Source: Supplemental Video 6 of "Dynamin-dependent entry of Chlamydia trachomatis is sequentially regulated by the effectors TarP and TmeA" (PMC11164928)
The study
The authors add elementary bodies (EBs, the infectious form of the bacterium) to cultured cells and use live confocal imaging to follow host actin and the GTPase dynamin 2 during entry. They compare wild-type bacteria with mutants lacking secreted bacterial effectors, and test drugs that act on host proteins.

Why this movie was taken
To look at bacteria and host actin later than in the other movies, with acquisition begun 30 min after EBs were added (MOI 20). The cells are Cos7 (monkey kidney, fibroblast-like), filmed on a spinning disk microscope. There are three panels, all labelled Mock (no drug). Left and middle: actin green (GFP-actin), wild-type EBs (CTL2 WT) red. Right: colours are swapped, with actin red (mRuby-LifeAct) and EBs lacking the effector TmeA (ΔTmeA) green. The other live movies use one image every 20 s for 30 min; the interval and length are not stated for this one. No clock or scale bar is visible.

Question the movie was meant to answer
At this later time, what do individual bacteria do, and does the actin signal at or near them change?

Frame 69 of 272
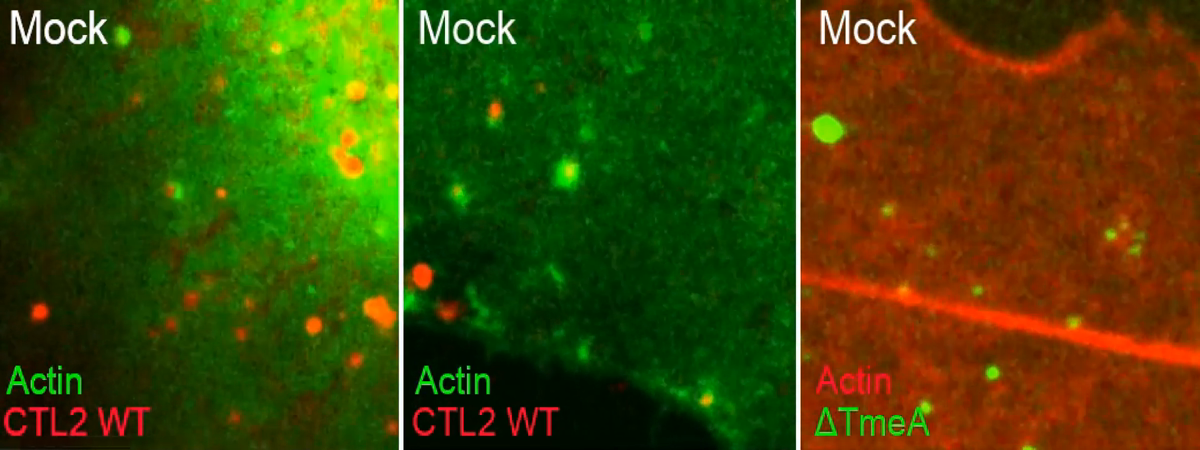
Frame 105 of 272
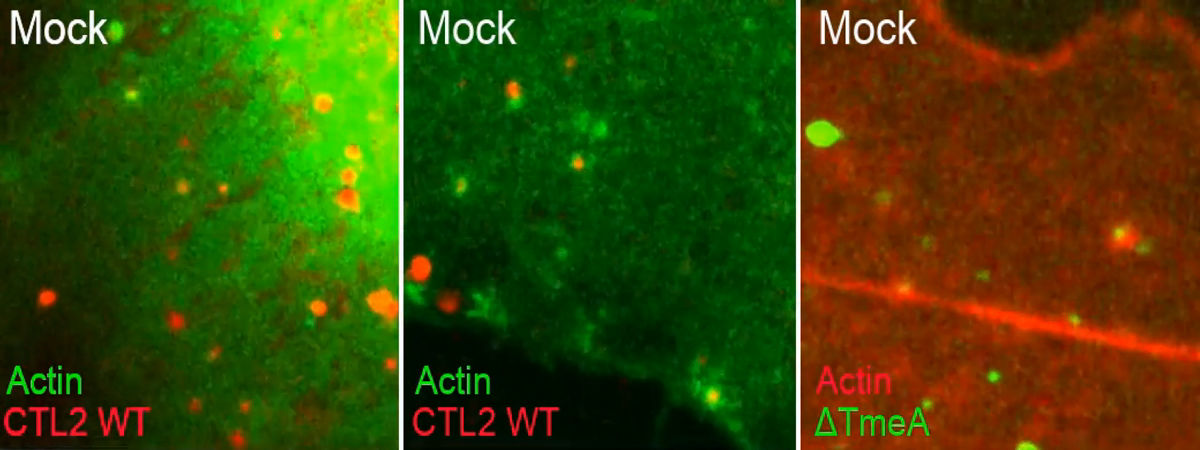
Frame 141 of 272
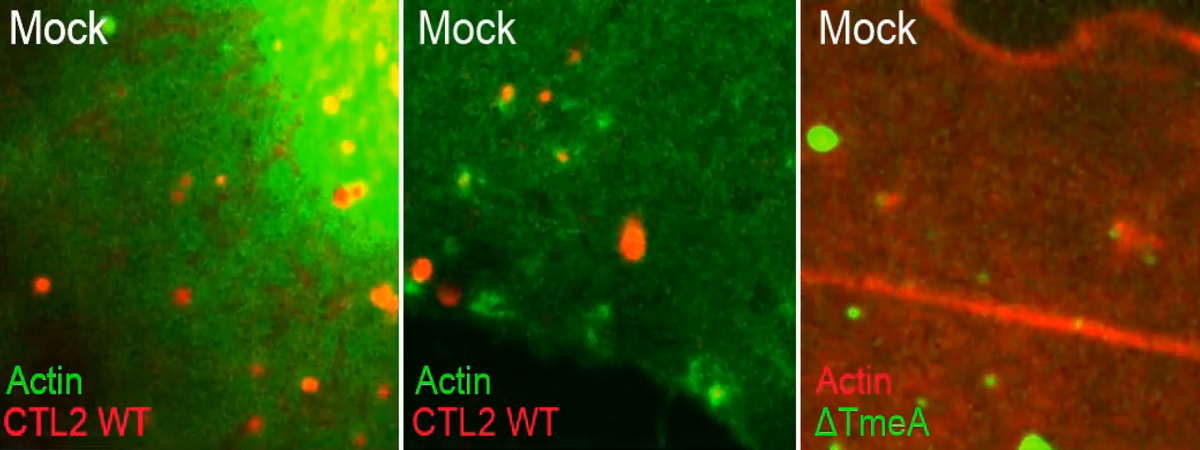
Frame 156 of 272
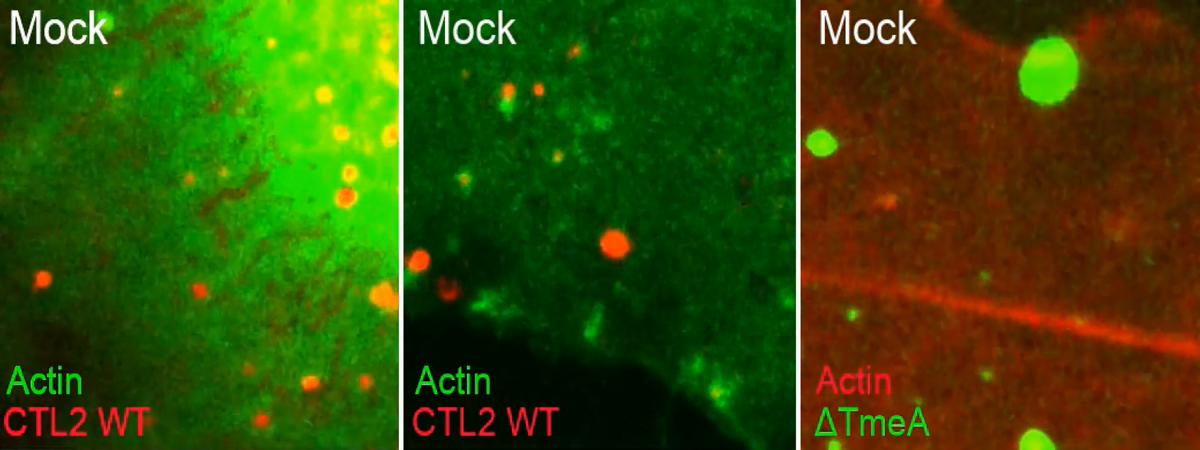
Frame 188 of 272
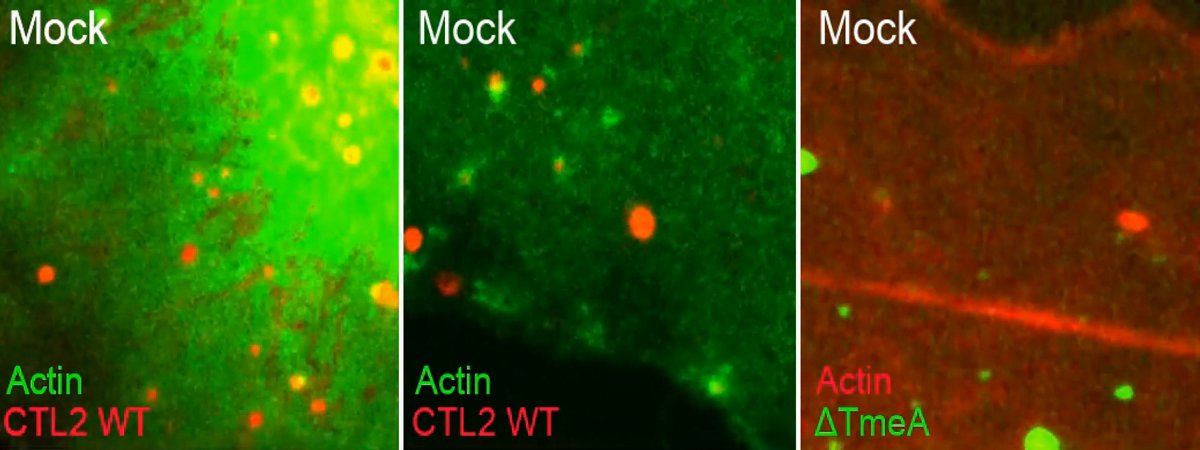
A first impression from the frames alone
Actin bursts continue where the bacterial signal has faded or vanished. Seen: the upper EB of the pair is bright at the start and barely visible after about frame 39, yet LifeAct masses later form around its old position, beside the surviving EB (123-131, 186-200, 216). The solitary site also flares at 246-254 with no clear EB in view. Inference: a dim internalised bacterium, or a patch of deposited effector or modified membrane, may keep nucleating actin without a visible surface EB. Bleaching or a depth change could also hide the EB.

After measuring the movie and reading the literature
Actin keeps flaring on fading Chlamydia particles
More than half an hour after being added, a few mutant Chlamydia particles in one cell flare with host actin again and again; in nearly all flares a dim bacterial signal can still be measured beside the actin, so the film is not evidence of actin forming where the bacterium has gone.

Chlamydia entry is usually described as one actin burst followed by uptake. In this late movie a first reader saw actin in the ΔTmeA cell flaring where the bacterial signal had faded or gone, and suggested a dim internalised bacterium or a leftover effector patch.

The test that decides the claim is whether an EB is still there during the flares, and it mostly goes against absence. Green signal above EB-free cortex lay within about one EB width of the actin in 26 of 27 flare images at the solitary site and 30 of 32 at the cluster. Higher bleed-through assumptions lower these to 21/27 and 27/32, and at the cluster the signal is usually the neighbouring EB. Depth, internalisation and effector deposits cannot be tested in these single-plane two-colour files.

The flares themselves are real. The film holds 89 distinct images. The solitary site shows 6-10 separate episodes depending on threshold; 300 EB-free boxes average 0.2 or fewer, with a maximum of 5. Other EBs in the cell, such as C and e122, show none before frame 230.

The fade is real too. The upper EB of the cluster drops from about 110 to 21 by frame 41, faster than comparison EBs, leaving a faint spot that comes close to or merges with its neighbour by about frames 86-89. The solitary EB dims gradually; late on it is as bright (15.5) as comparison EBs at 15-17.

The best case for absence is frames 248-257. The actin core has no green beyond bleed-through, a weak spot lies 12-22 px away, and frame 257 has none above background. But EB-free actin is not unusual: the same cell has a moving spot with no EB history, and similar bodies appear in two of three other movies opened.

My reading, in this one cell, is that a few actin-competent EBs signal repeatedly while their dye bleaches or moves out of focus. The cause is not tested. Internalisation of the upper EB at frame 41 is possible; a deposited patch has no direct support.

The legend of this movie already says some EBs 'elicit defective and sporadic recruitment of actin'. Figs 2 and 6 align one peak per event, and Fig. S1 scores entry as disappearance of bacterial signal. What is left as new is a count of repeats on one fading EB, and a caution that loss of label need not mean entry or the end of actin signalling. One relevant earlier paper from the lab could not be found, so novelty is uncertain.

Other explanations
1. Deposited effector or modified membrane nucleates actin without an EB (about 5%). For: EB-free cores at 248-251 and frame 257. Against: EB signal nearby in 56 of 59 flare images; no effector or membrane marker.

2. The upper EB was internalised around 38-41 and still nucleates actin (about 25%; overlaps the best explanation). For: abrupt fade, then a faint spot. Against: single plane; it merges with its neighbour, whose signal then accounts for most cluster detections.

3. Unrelated host actin bodies near EBs (about 12%, for some late flares). For: an EB-free moving spot in the same cell; others in two movies; 300 EB-free boxes reach a maximum of 5 episodes. Against: mean there only 0.2.

4. Display or compression artefact (about 2%). Against: flares last several independent images and are local. Bleed-through and chroma smear do limit claims about weak green inside actin.

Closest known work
Nearest: PMC11164928 (opened: text passages, Figs 2, 6, S1, legends). Same movie; reports sporadic late actin recruitment by EBs. Left as new: a count of repeats (6-10) at one EB that is losing its dye.

PMC12203932 (opened, passages): review of rapid TarP/TmeA-driven recruitment and turnover, about 80% of EBs inside by 10 min; no recurrence in the passages read.

PMC3930595 (opened, passages): host Crk stays at nascent inclusions, linked to TepP; lasting signalling at the bacterium, not actin flares.

PMC7526919, PMC7845632, PMC2279300: search openings only. The lab's 2022 live-imaging paper (PMID 36093837) was not found by the search tool, so novelty is uncertain.

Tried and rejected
The first tracker of the upper EB jumped to its neighbour by about frame 62-71; replaced by listing all green peaks. Flare hits near the stress fibre after about frame 230 are registration error and set aside. The 89% against 17% comparison used a noisy chance level, so it was replaced by the EB-free cortex test. The automatic flare count in MOESM10 was unselective (904 and 1320 hits) and is not used. Comparison EBs A and B cross the stress fibre and can carry fibre signal; A had 4 actin-positive images, so 'non-flaring' is secure only for C and e122 and, before frame 230, B.

